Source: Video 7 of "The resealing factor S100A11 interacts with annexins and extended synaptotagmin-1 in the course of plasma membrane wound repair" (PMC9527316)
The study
The authors wound the plasma membrane of single cultured human endothelial cells with a laser, film the response, and test what the calcium-binding protein S100A11 and its possible partners, including annexins, do in membrane repair.

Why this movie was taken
It is part of a comparison of annexin behaviour in wild-type and S100A11-knockout cells; this one shows a knockout EA.hy926 cell (CRISPR/Cas) expressing ANXA2-GFP. Left: ANXA2-GFP (cyan). Right, same field: FM4-64 ("red fire" colours), a dye that cannot cross intact membrane and fluoresces when inserted in membranes; it can enter through a wound and label internal membranes, so its signal is used to assess resealing. The medium contains 2.5 mM calcium. An 820 nm laser hits the lateral edge of the cell at the white triangle, at time 0, after the second frame. Confocal, 1.56 s per frame, 120 frames; printed clock (min:s) from -00:02 to 03:04. The scale bar is 10 µm in the matching figure; its length is not stated for the movie.

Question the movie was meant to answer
How do the distribution of ANXA2-GFP and the FM4-64 signal behave over time after a laser wound in a cell without S100A11?

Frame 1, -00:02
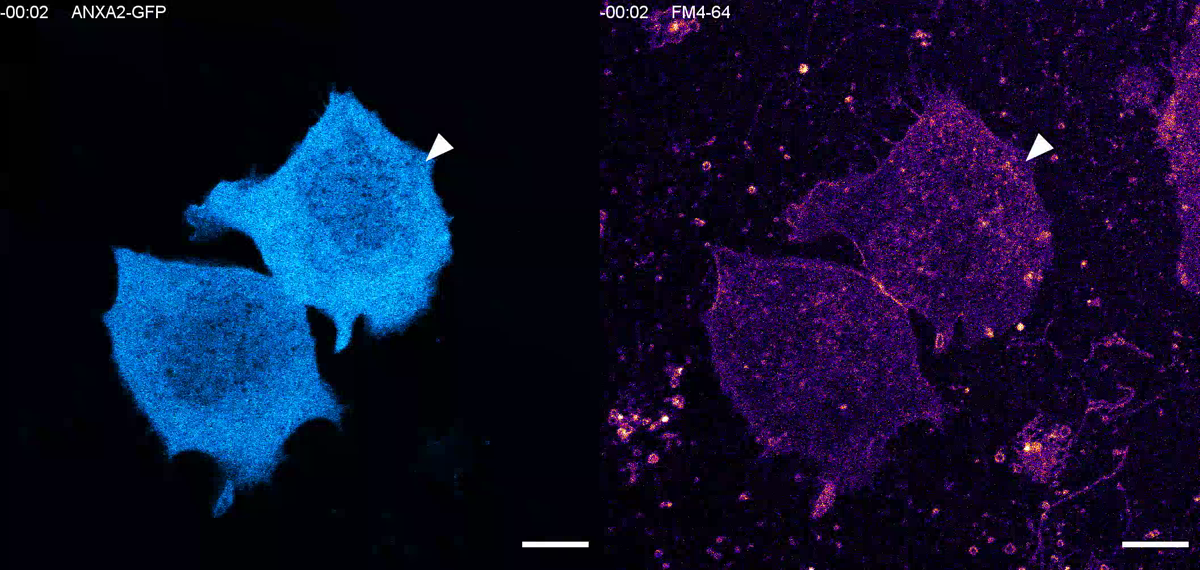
Two neighbouring EA.hy926 endothelial cells lacking S100A11 are at rest, with the plasma membrane keeping millimolar calcium outside and submicromolar calcium inside. ANXA2 senses a breach of that gradient: when calcium rises, its core domain binds acidic phospholipids such as phosphatidylserine and PI(4,5)P2 on the inner leaflet. In other cells, annexins gathered this way at wounds, often with S100 dimers bridging them, help draw membranes together and organise actin while the hole closes. S100A10 is ANXA2's classical partner, but S100A11 has also been linked to ANXA2 in repair, so the laser cut will test whether ANXA2 still reaches the wound and whether the cell reseals without S100A11.

For now ANXA2-GFP is mostly cytosolic, as expected at low calcium: it fills both cells evenly, is dimmer over the nucleus, and forms no bright rim or patch at the targeted edge. FM4-64 weakly marks the cell surfaces, is stronger where the two cells' membranes meet, and picks out puncta that are probably surface or endocytic vesicles, plus membrane remnants on the substrate. No bright internal membrane network is stained, so the target cell appears intact. The unwounded neighbour, which also expresses ANXA2-GFP, will serve as an internal control.

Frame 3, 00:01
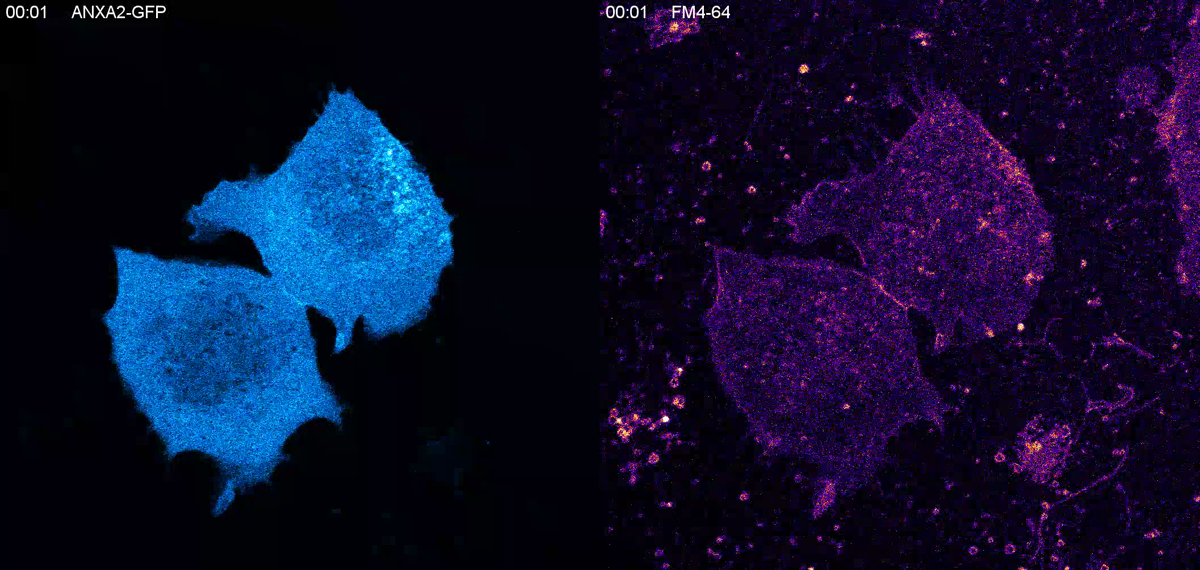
The target cell has been breached, and within about a second of the cut its ANXA2 is already leaving the cytosol for membranes. The corner of the cell that was hit is gone in both ANXA2-GFP and FM4-64, leaving the edge about 2 µm farther in if the bar is 10 µm; the cut may have destroyed this flap of membrane or made it snap back. Behind the new edge, ANXA2-GFP forms bright clusters in a band reaching toward the nucleus, while the cytosol dims even on the far side of the cell and the nucleus stands out less. The neighbour stays even, so this is not general bleaching, although the laser could have bleached some GFP in the target. Calcium entering through the hole probably drives the shift. It should be highest near the wound, where the clusters are densest, but the cell-wide dimming and a faint ANXA2 line at the cell contact suggest that it has spread further. The clusters may be plasma membrane patches or nearby vesicles.

FM4-64 brightens along the injured margin, consistent with dye starting to reach inner membranes there. S100A11 is therefore not needed for this first ANXA2 response; whether the hole closes is still open.

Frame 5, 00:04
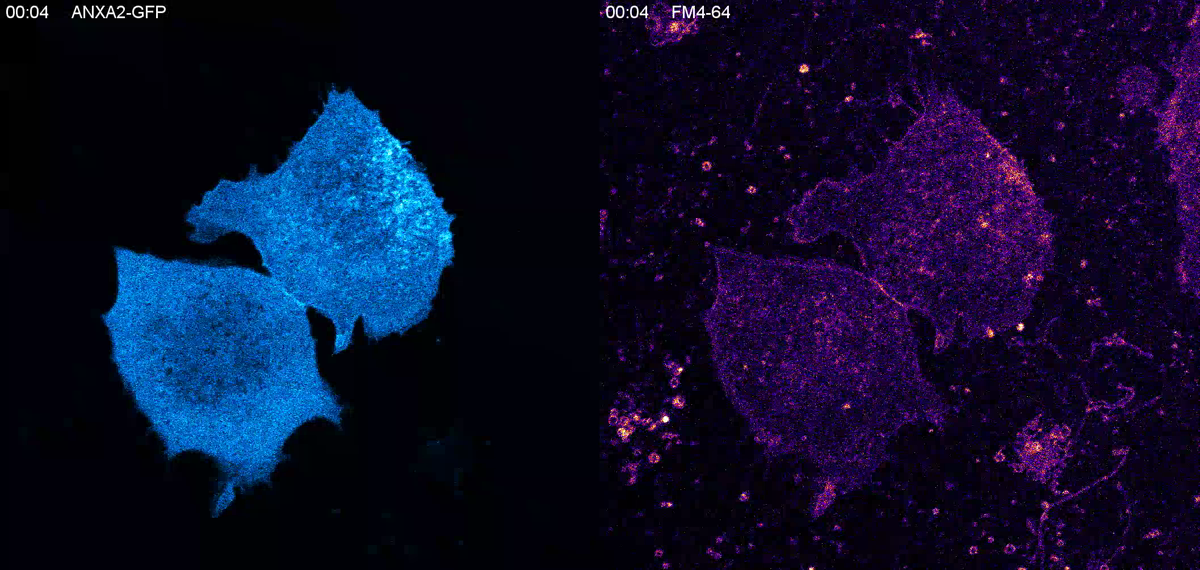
The calcium signal is probably spreading through the wounded cell, with ANXA2 moving onto membranes progressively farther from the cut. The bright ANXA2-GFP clusters no longer form only a compact band: they extend along the injured side toward the cell's lower half and merge into a coarse, patchy mesh. The rest of the cytoplasm becomes mottled, and the nuclear shadow nearly disappears. That fits loss of the soluble pool, since ANXA2 on plasma membrane above and below the nucleus would hide the shadow. The line at the cell contact is sharper too, while the neighbour's interior stays even with its nucleus distinct, so its calcium probably has not risen much.

FM4-64 gains a little more at the injured margin but stays local. Unlike diffusing calcium, the dye lodges in the first membranes it meets, so this confinement does not show that the hole has closed. ANXA2 recruitment continues without S100A11, but no single tight cap marks the wound yet.

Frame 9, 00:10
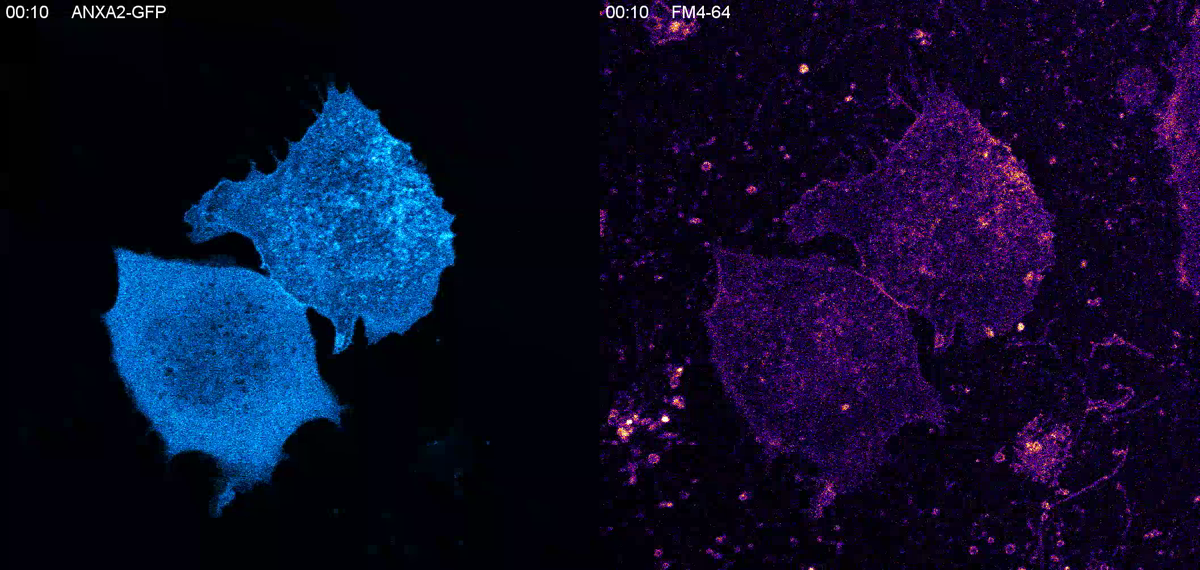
The wounded cell's ANXA2 response has become cell-wide, so calcium has probably risen throughout the cytoplasm. Over about six seconds the mottling has coarsened into bright patches across the cell body, including over the nucleus. At the far lobe the cytosol darkens while a thin ANXA2 rim appears, the clearest sign yet that the soluble pool is binding plasma membrane rather than simply bleaching. The wound-side band now stands out less, either because calcium is evening out or because distant membranes compete for a limited ANXA2 pool. The neighbour stays even and its nucleus distinct.

Fine processes along the margin opposite the wound now carry ANXA2. FM4-64 already outlined them before the cut, and the margin itself has not drawn in, so ANXA2 is decorating existing plasma membrane that holds too little cytosol to have shown earlier, not marking a retraction.

FM4-64 increases modestly and reaches a little farther inward from the injured margin, so dye is probably still entering or spreading between membranes. Just behind the wound a round compartment with a dim centre takes on a rim of both markers; it may be a swollen vesicle. Resealing is not yet evident, and ANXA2 has not concentrated into a cap.

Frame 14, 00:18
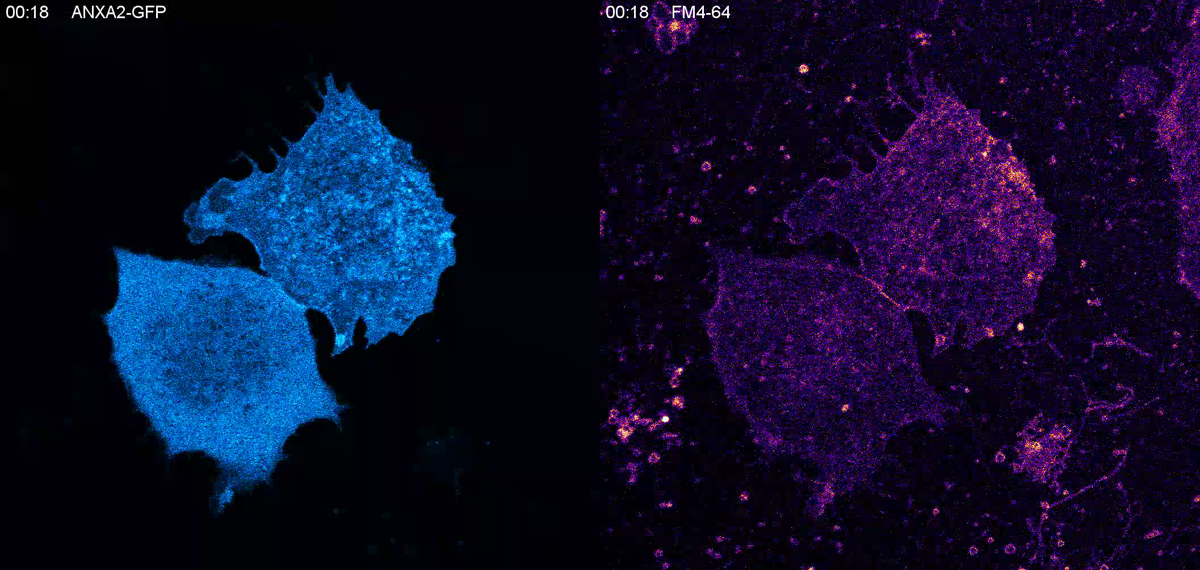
By 18 s the wounded cell still shows no sign of having resealed, and calcium probably remains high throughout it, because ANXA2 stays on membranes rather than returning to the cytosol. The ANXA2-GFP patches persist and spread more evenly over the cell body, while the early wound-side band loses prominence. At the far lobe, the interior clears into dark pockets outlined by ANXA2, showing further loss of the soluble pool. The cell's ANXA2-GFP signal is now about a quarter below its starting level while the neighbour's is unchanged; some protein may have leaked out through the hole, been bleached by the laser, or bound membranes outside the focal plane. No compact cap has formed at the wound. A small bright ANXA2 spot lies well away from it on the same side, where FM4-64 already marked membrane before the cut.

The margin opposite the wound stays in place. Its fine processes become more prominent as more ANXA2 binds them and as they thicken and bend.

FM4-64 rises, strongest near the injured margin but now also more diffusely across the cell body, while the neighbour fades very slightly. Continued dye entry is the likeliest reason, though dye already inside could be spreading.

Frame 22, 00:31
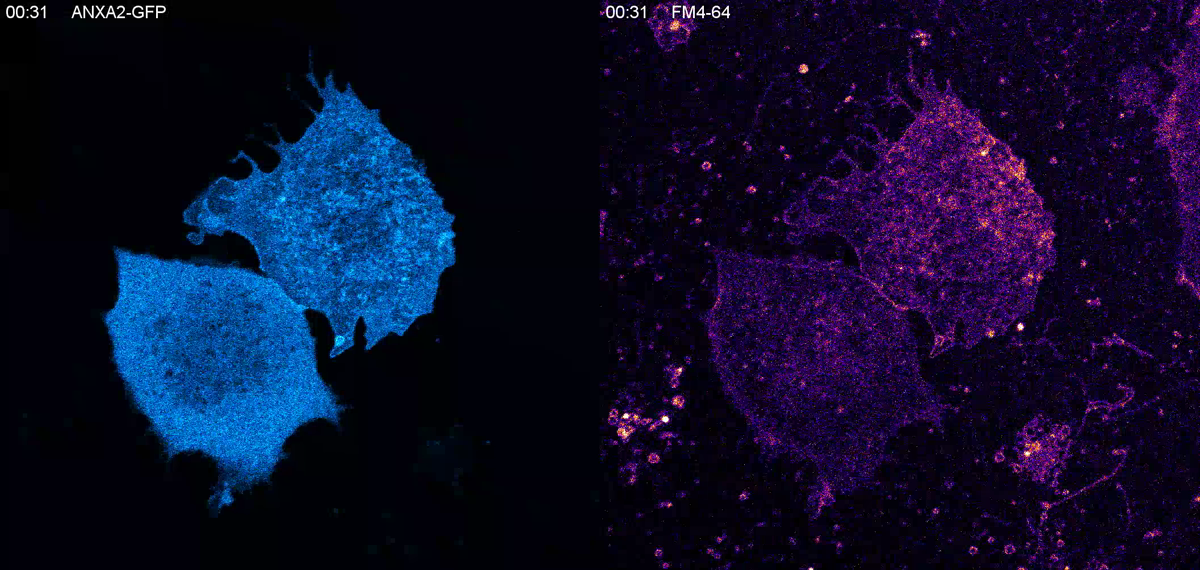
The wounded cell's ANXA2 is starting to rearrange, but the cell still has not resealed. The coarse ANXA2-GFP patches soften into a finer mesh, and from about 24 s a dim area, probably the nucleus, reappears in the cell centre. Falling calcium could be releasing some ANXA2 from membranes. However, the far lobe keeps its dark pockets and outlined rim, so the soluble pool has not clearly recovered. ANXA2 may instead be redistributing among membranes, or the focal plane may now cut the nucleus differently.

FM4-64 rises fast in this interval and reaches deeper from the injured side as a punctate mesh, while the neighbour does not brighten, so dye is most likely still pouring in. A dense FM4-64 patch is also building on the cut edge itself, as if membrane were piling up at the wound, yet ANXA2 is sparse there and has fallen from above the cell's average to slightly below it. The ANXA2 mesh elsewhere largely coincides with the FM4-64 mesh, which places much of it on dye-accessible membranes, though a little GFP bleeding into the dye channel could add to the match.

The margin opposite the wound still does not draw in; its existing processes thicken and curl, and the far lobe pushes out a small rounded protrusion, probably a bleb.

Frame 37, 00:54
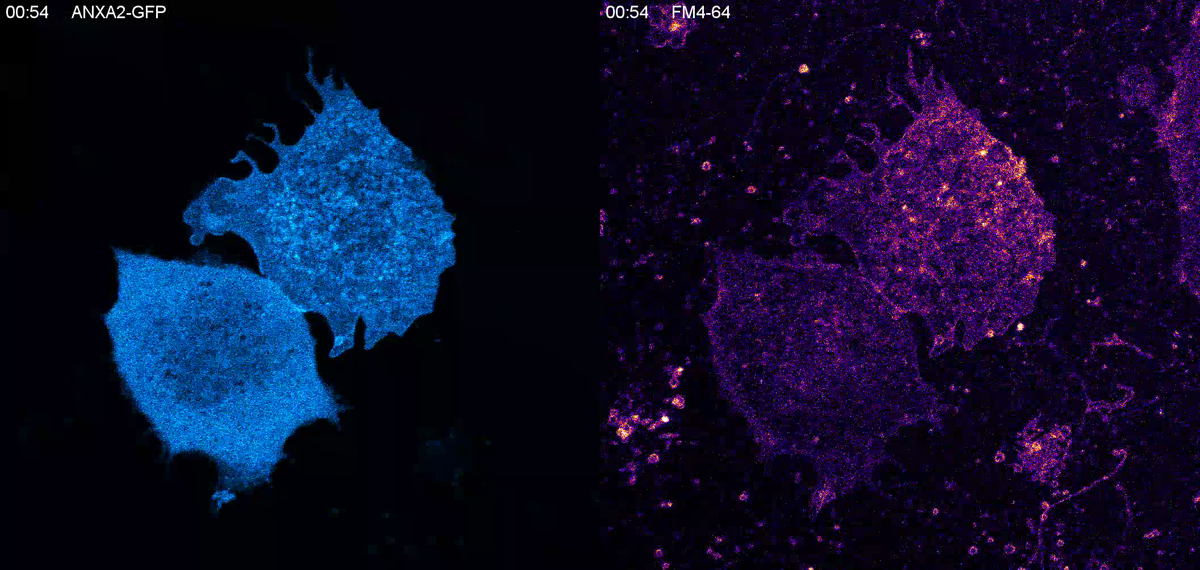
The wounded cell is settling into a sustained response rather than recovering, and it still shows no sign of having resealed. FM4-64 keeps climbing, more slowly than in the previous half minute, and now labels much of the cell body as a punctate mesh, with new bright puncta well inside the cell, while the neighbour stays dim. Dye is probably still entering through an open or leaky wound, although transfer between membranes already stained could explain some of the inward spread.

ANXA2 remains on membranes as a mesh, increasingly broken by small dark gaps that could be organelles or swollen vesicles excluding it. The probable nucleus stays only faintly visible. The far lobe looks somewhat more evenly filled, which could mean a little ANXA2 has returned to the cytosol or that the lobe has thickened, but the cell body has not regained the neighbour's smooth signal. Calcium therefore probably remains raised. At the wound, the dense FM4-64 patch persists on the cut edge but ANXA2 is dimmer there than over the rest of the cell, the reverse of a cap.

The outline holds its position, so the cell neither contracts nor collapses while dye accumulates.

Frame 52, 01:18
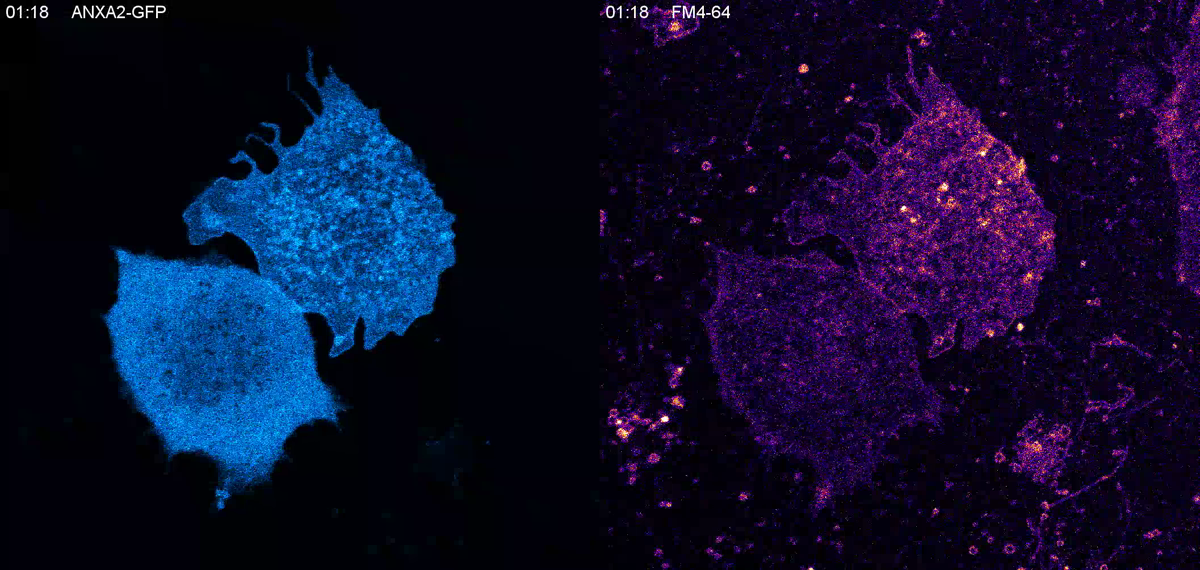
The wounded cell is now slowly remodelling its internal membranes while calcium probably stays raised. ANXA2 separates more sharply into bright patches and dark gaps, with more contrast but little change in patch size, rather than returning to the smooth cytosolic pattern that the neighbour keeps. ANXA2 can help aggregate and fuse membranes when calcium is high (PMC7565960), so vesicles may be clustering, but swelling organelles that squeeze the cytoplasm between them could give the same texture.

FM4-64 climbs little overall in these 24 seconds. The wound side is level, while membranes farther from the wound still gain dye and one punctum deep in the cell brightens strongly. Dye is therefore still being passed or delivered inward. The slowing could mean that the leak is shrinking, but saturation of membranes near the wound or bleaching offsetting slow entry would look similar, so resealing remains unproven.

The cell outline barely moves, and the far lobe's small rounded protrusion has merged into a smoother edge. ANXA2 still forms no cap at the cut edge.

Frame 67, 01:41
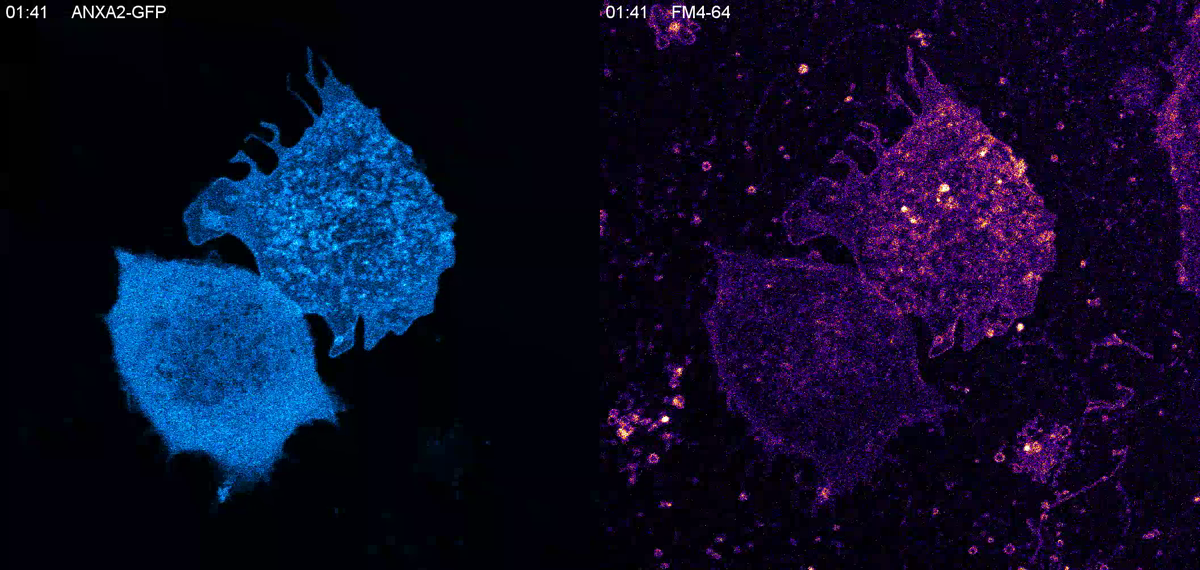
The wounded cell remains in its sustained, high-calcium-like state, and its internal membranes keep reorganising slowly. ANXA2 patches stand out more sharply from the dark gaps between them, especially over the cell centre, where a dim area that is probably the nucleus stays crossed by ANXA2-bearing membrane. This steady drift without return to a smooth cytosolic signal argues against calcium having fallen to resting levels by 100 s, although ANXA2 left on aggregated or damaged membranes could lag behind a falling calcium level.

FM4-64 pauses: averaged over the cell it is nearly level, while the existing inner puncta persist. The neighbour's signal slips slightly over the same time, so fading of the dye may be hiding slow entry. This pause is the nearest the cell comes to a plateau and cannot by itself be read as resealing. The outline holds still, and no ANXA2 cap has formed at the cut edge.

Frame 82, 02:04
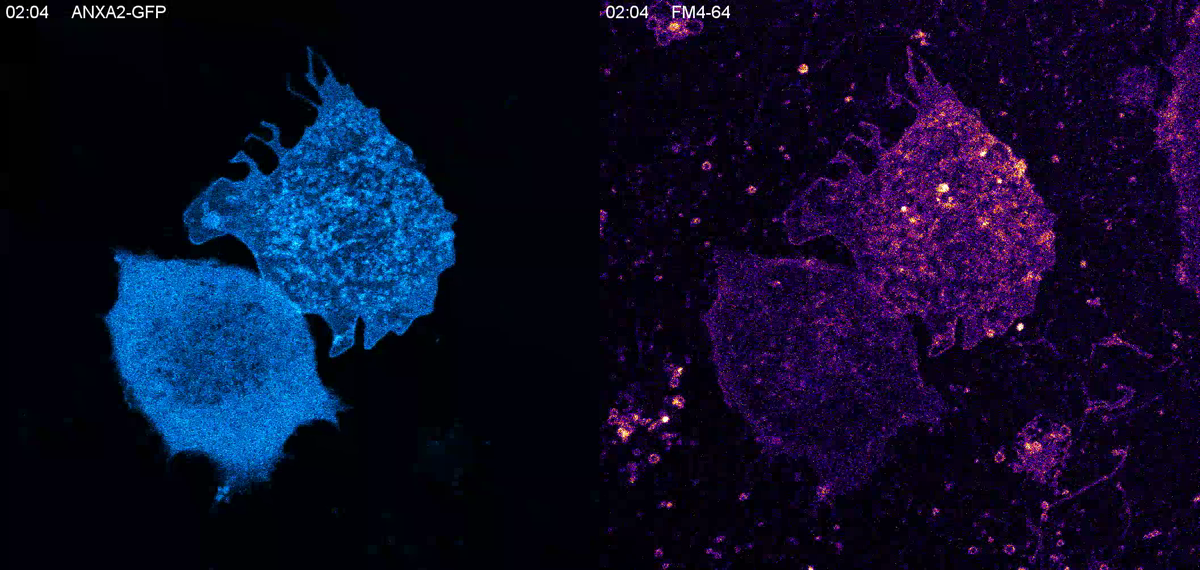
The wounded cell is probably still leaking two minutes after the cut, because FM4-64 is climbing again after its brief pause. The rise is small, about 5% over these 23 seconds, but steady and well above frame-to-frame flicker, and it occurs both near the wound and on the far side while the neighbour stays flat. Simple transfer from membranes near the wound would have dimmed those as it brightened distant ones, so slow entry through an incompletely sealed wound fits better, unless stained membrane is moving into the focal plane. The same inner puncta and the cut edge stay brightest.

ANXA2 itself changes little. It remains on membranes, its patches and gaps now hold almost fixed positions, and the space between them does not refill toward the smooth signal that the neighbour keeps. Calcium has therefore probably not returned to rest, which agrees with a continuing leak, although ANXA2 trapped on aggregated membranes would look the same. The outline holds still without collapse, and ANXA2 still builds no cap at the wound.

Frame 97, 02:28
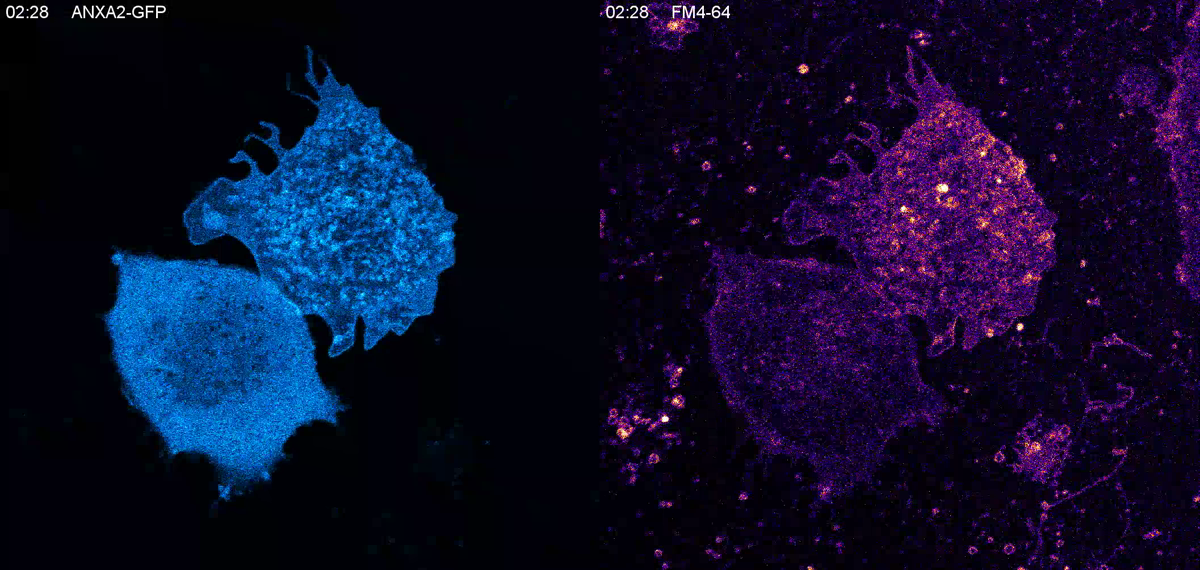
The wounded cell continues to take up dye slowly, with no new phase of repair or collapse. FM4-64 rises by another few percent over 24 seconds across the cell body, near and far from the wound alike, while the neighbour does not rise. Slow leakage through an unsealed or poorly sealed wound remains the likeliest reason; the same inner puncta and the cut edge stay brightest.

ANXA2 stays in patches separated by dark gaps, and the cytosol does not recover the smooth signal that the neighbour keeps. The pattern has become almost static, so the earlier membrane reorganisation has largely finished. Calcium still entering through the leak could keep ANXA2 bound, as could its trapping on clustered membranes. The still outline shows that the cell keeps its gross structure despite this prolonged response. With most ANXA2 apparently held on membranes across the cell, little may be free to gather at the cut edge, where it remains dimmer than elsewhere.

